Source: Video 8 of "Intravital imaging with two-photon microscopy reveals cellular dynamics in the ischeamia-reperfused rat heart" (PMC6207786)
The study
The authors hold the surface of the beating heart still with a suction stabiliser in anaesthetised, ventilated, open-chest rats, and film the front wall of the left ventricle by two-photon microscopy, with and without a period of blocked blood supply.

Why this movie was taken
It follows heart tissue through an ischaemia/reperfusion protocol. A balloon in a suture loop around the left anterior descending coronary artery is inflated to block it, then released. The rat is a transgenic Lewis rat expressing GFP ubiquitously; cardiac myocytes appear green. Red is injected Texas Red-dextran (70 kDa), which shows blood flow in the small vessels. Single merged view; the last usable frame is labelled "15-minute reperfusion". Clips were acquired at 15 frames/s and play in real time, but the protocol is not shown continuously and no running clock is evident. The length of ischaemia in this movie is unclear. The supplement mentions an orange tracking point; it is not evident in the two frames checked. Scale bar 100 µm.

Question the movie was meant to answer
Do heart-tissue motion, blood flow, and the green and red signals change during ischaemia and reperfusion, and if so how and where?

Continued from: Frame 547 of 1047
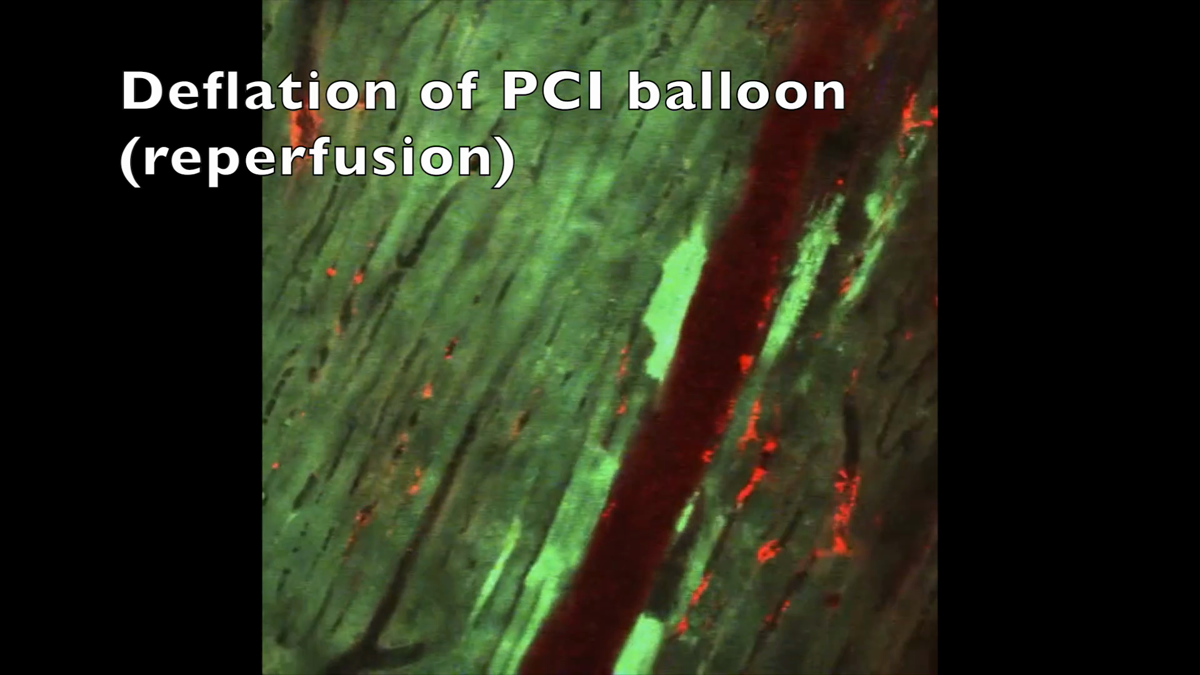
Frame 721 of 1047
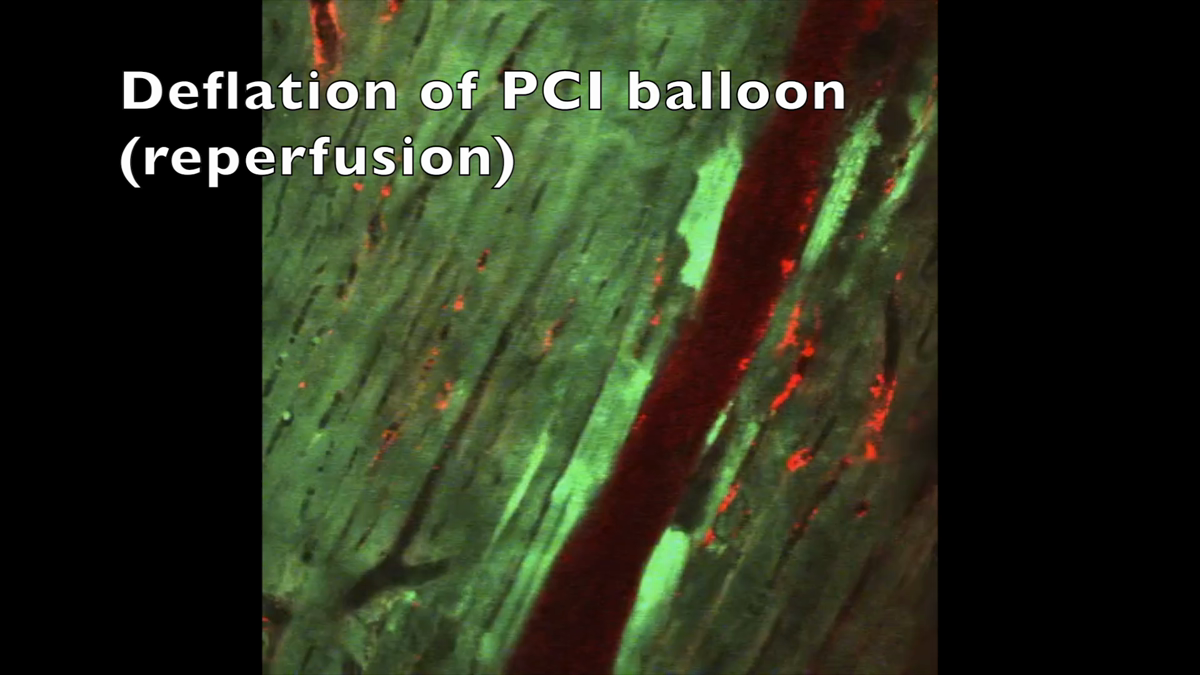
The myocardium is sliding back toward its pre-ischaemic position as reperfusion proceeds, without visible reperfusion injury. Over about 6 s the fibres and large vessel move some 75-80 µm along the fibre direction, at a steady rate of roughly 13 µm/s, undoing much of the displacement that arose during the occlusion gap. The branching channel's base comes back into view because of it. A slow, steady return over many beats is not a single breath. Refilled vessels stiffening the wall, renewed tension in the myocytes, or the suture loop relaxing after deflation could each produce it. The beating stroke does not grow with it: it eases from about 31 to 27 µm.

In other hearts, oxygen returning to calcium-overloaded myocytes can drive hypercontracture within minutes, leaving short, torn cells. Here the brightest myocytes keep their length, notched or blunt ends and GFP, and the speckling in the one across the vessel was already present, so it is not new vacuolation. That fits injury that is still mild, or too early to show.

Dextran stays within the large vessel, with no spreading haze, and the deposits keep their pattern. The branching channel remains dark, so reflow is still not directly shown.

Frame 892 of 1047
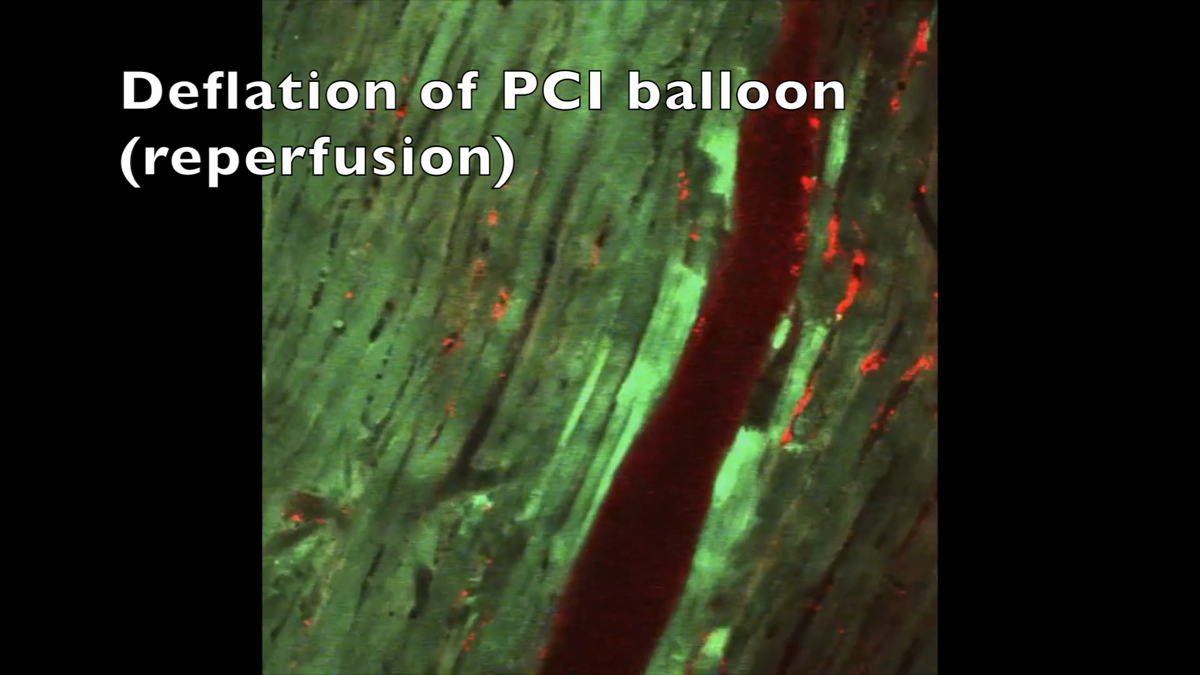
The myocytes are still beating about 6 s further into the reperfusion clip, and the wall has now returned almost to where it lay before ischaemia. The slide along the fibres continues at the same pace for another 70 µm or so, bringing back the branching channel's base, the clumps beside it and the blunt-ended myocyte, all present in the opening scene. They are therefore not evidence of new GFP expression or leak. A displacement that built up during occlusion and reverses after deflation is better explained by the manoeuvre itself, through altered muscle tension, refilling or the suture loop, than by one-way slipping or breathing.

No hypercontracture is visible. The bright myocytes keep their length and blunt ends, and the dark segment beside them persists. One looks ragged and dimmer along its flank in some images but smooth in others, so depth movement explains this better than fragmentation. The stroke stays near 27 µm, well below the 47 µm of the opening beats, so motion has not recovered with position.

Dextran remains within the large vessel without spreading haze, and the channel stays dark, leaving reflow unproven.

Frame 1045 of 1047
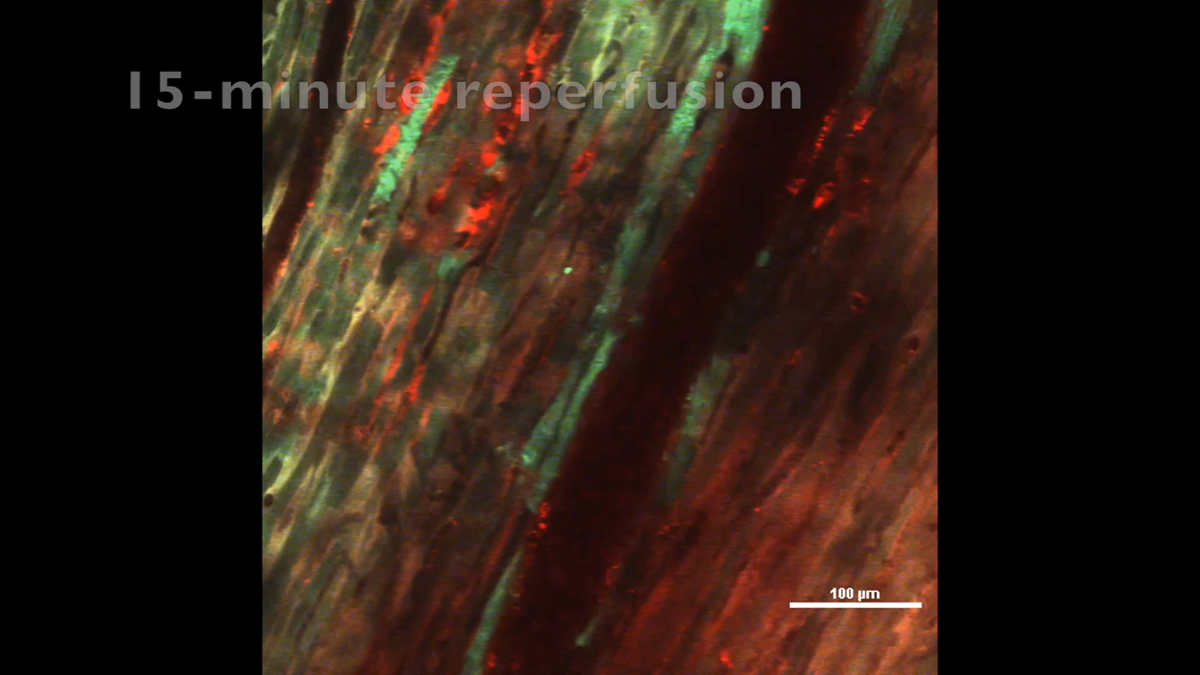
By 15 minutes of reperfusion, this myocardium looks injured: many myocytes have probably lost membrane integrity, and small vessels have leaked. The vessel, the blunt-ended myocyte beside it, a tiny bright rod and paired bright fibres on the other side keep their relative places, so this is very probably the same field. The blunt-ended myocyte survives as a shorter, dimmer stretch, while much of the large bright cell opposite has gone dark. GFP is patchy elsewhere, and a diffuse red haze, strongest on one side of the vessel, exceeds the signal in its lumen, which has itself dimmed. A red gain change alone could not reverse that contrast. Leaky capillaries would let Texas Red-dextran into the interstitium, and ruptured myocytes would lose GFP and admit dextran, although autofluorescence and a different depth or display setting could contribute. In rat hearts, reperfusion adds greatly to leakage after 30 minutes of ischaemia (PMC4938574), longer than either duration labelled here.

The wall still beats, at about 5.1 per second, but its swing is only about 14 µm, half that of early reperfusion. This fits weaker or stiffer muscle, though changed stabiliser contact could also restrain it. The change arose across a cut, so its onset is unseen.

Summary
The ventricular wall is a sheet of electrically coupled myocytes whose beating depends on continuous coronary supply. Each image takes 1/15 s, giving about 35 s of footage. The opening clip (0 to about 12 s) shows probable baseline, then balloon inflation, labelled from about 5 s. The wall beats about 5.6 times a second, while its side-to-side swing falls from about 47 to 30 µm and the tissue starts creeping along its fibres, both beginning before the caption. After a cut it returns labelled five-minute ischaemia (12 s), displaced a further 120 µm and swinging about 27 µm. The companion movie labels the same images 15-minute ischaemia, so the duration is uncertain. About 2 s after the deflation caption (16 s), the wall begins sliding back, reaching roughly its original position by 30 s. Myocyte GFP and the dextran in the large vessel hold throughout.

After a second cut, at 15 minutes of reperfusion (32 to 35 s), GFP is patchy, red haze fills much of the tissue and the swing is only about 14 µm. Matching cells beside the vessel show that this is very probably the same field. The likeliest reading is that myocytes lost membrane integrity and small vessels leaked. The onset is hidden by the cut, so ischaemia and reperfusion cannot be separated as causes.

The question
The movie answers partly. Motion changes: the swing shrinks by about a third to two-fifths by ischaemia (375 onward), stays low in early reperfusion apart from a small rise near 540, and halves again by 15 minutes (981 onward). The beat rate is about 5.6, 5.8 and finally 5.1 per second. Force is unmeasured, and the first fall precedes the inflation caption, so it cannot be assigned cleanly to ischaemia. Flow is barely answered: brief specks in the large vessel suggest its contents keep moving, including during labelled ischaemia (413), but they give no rate or direction, and the branching channel never fills with dextran. GFP and dextran show no clear lasting change until the final clip, when myocyte GFP becomes patchy and red haze outside the large vessel exceeds its lumen (547 against 1045). That supports injury, but not its timing or exact mechanism.

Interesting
The wall slides along its fibres around inflation and the occlusion gap, then reverses at about 13 µm/s soon after the deflation caption. This could be ischaemic muscle stretching and then regaining tension or volume; ischaemic muscle with reduced active force is known to lengthen in early systole (PMC10357602). Pull from the balloon loop is an equally good explanation. My confidence that the slide follows the manoeuvre is moderate, and in its cause low. Sham inflations of a balloon beside, not around, the artery, with ventricular pressure recorded, would distinguish these.

Neighbouring myocytes differ in outcome: at frame 1045, GFP-rich cells persist beside dark or reddish ones, especially along the large vessel. Injury may strike cell by cell, or survivors may simply have started with more GFP. I am moderately confident in the pattern and unsure of its cause. Tracking identified cells with a far-red membrane-impermeant dye and a mitochondrial potential dye would separate these.

Red deposits line narrow channels from the first frame through deflation. They may be perivascular macrophages holding dextran, or autofluorescent granules. My confidence is low to moderate. Imaging before dextran injection, then staining for CD68 or CD163, would test this.

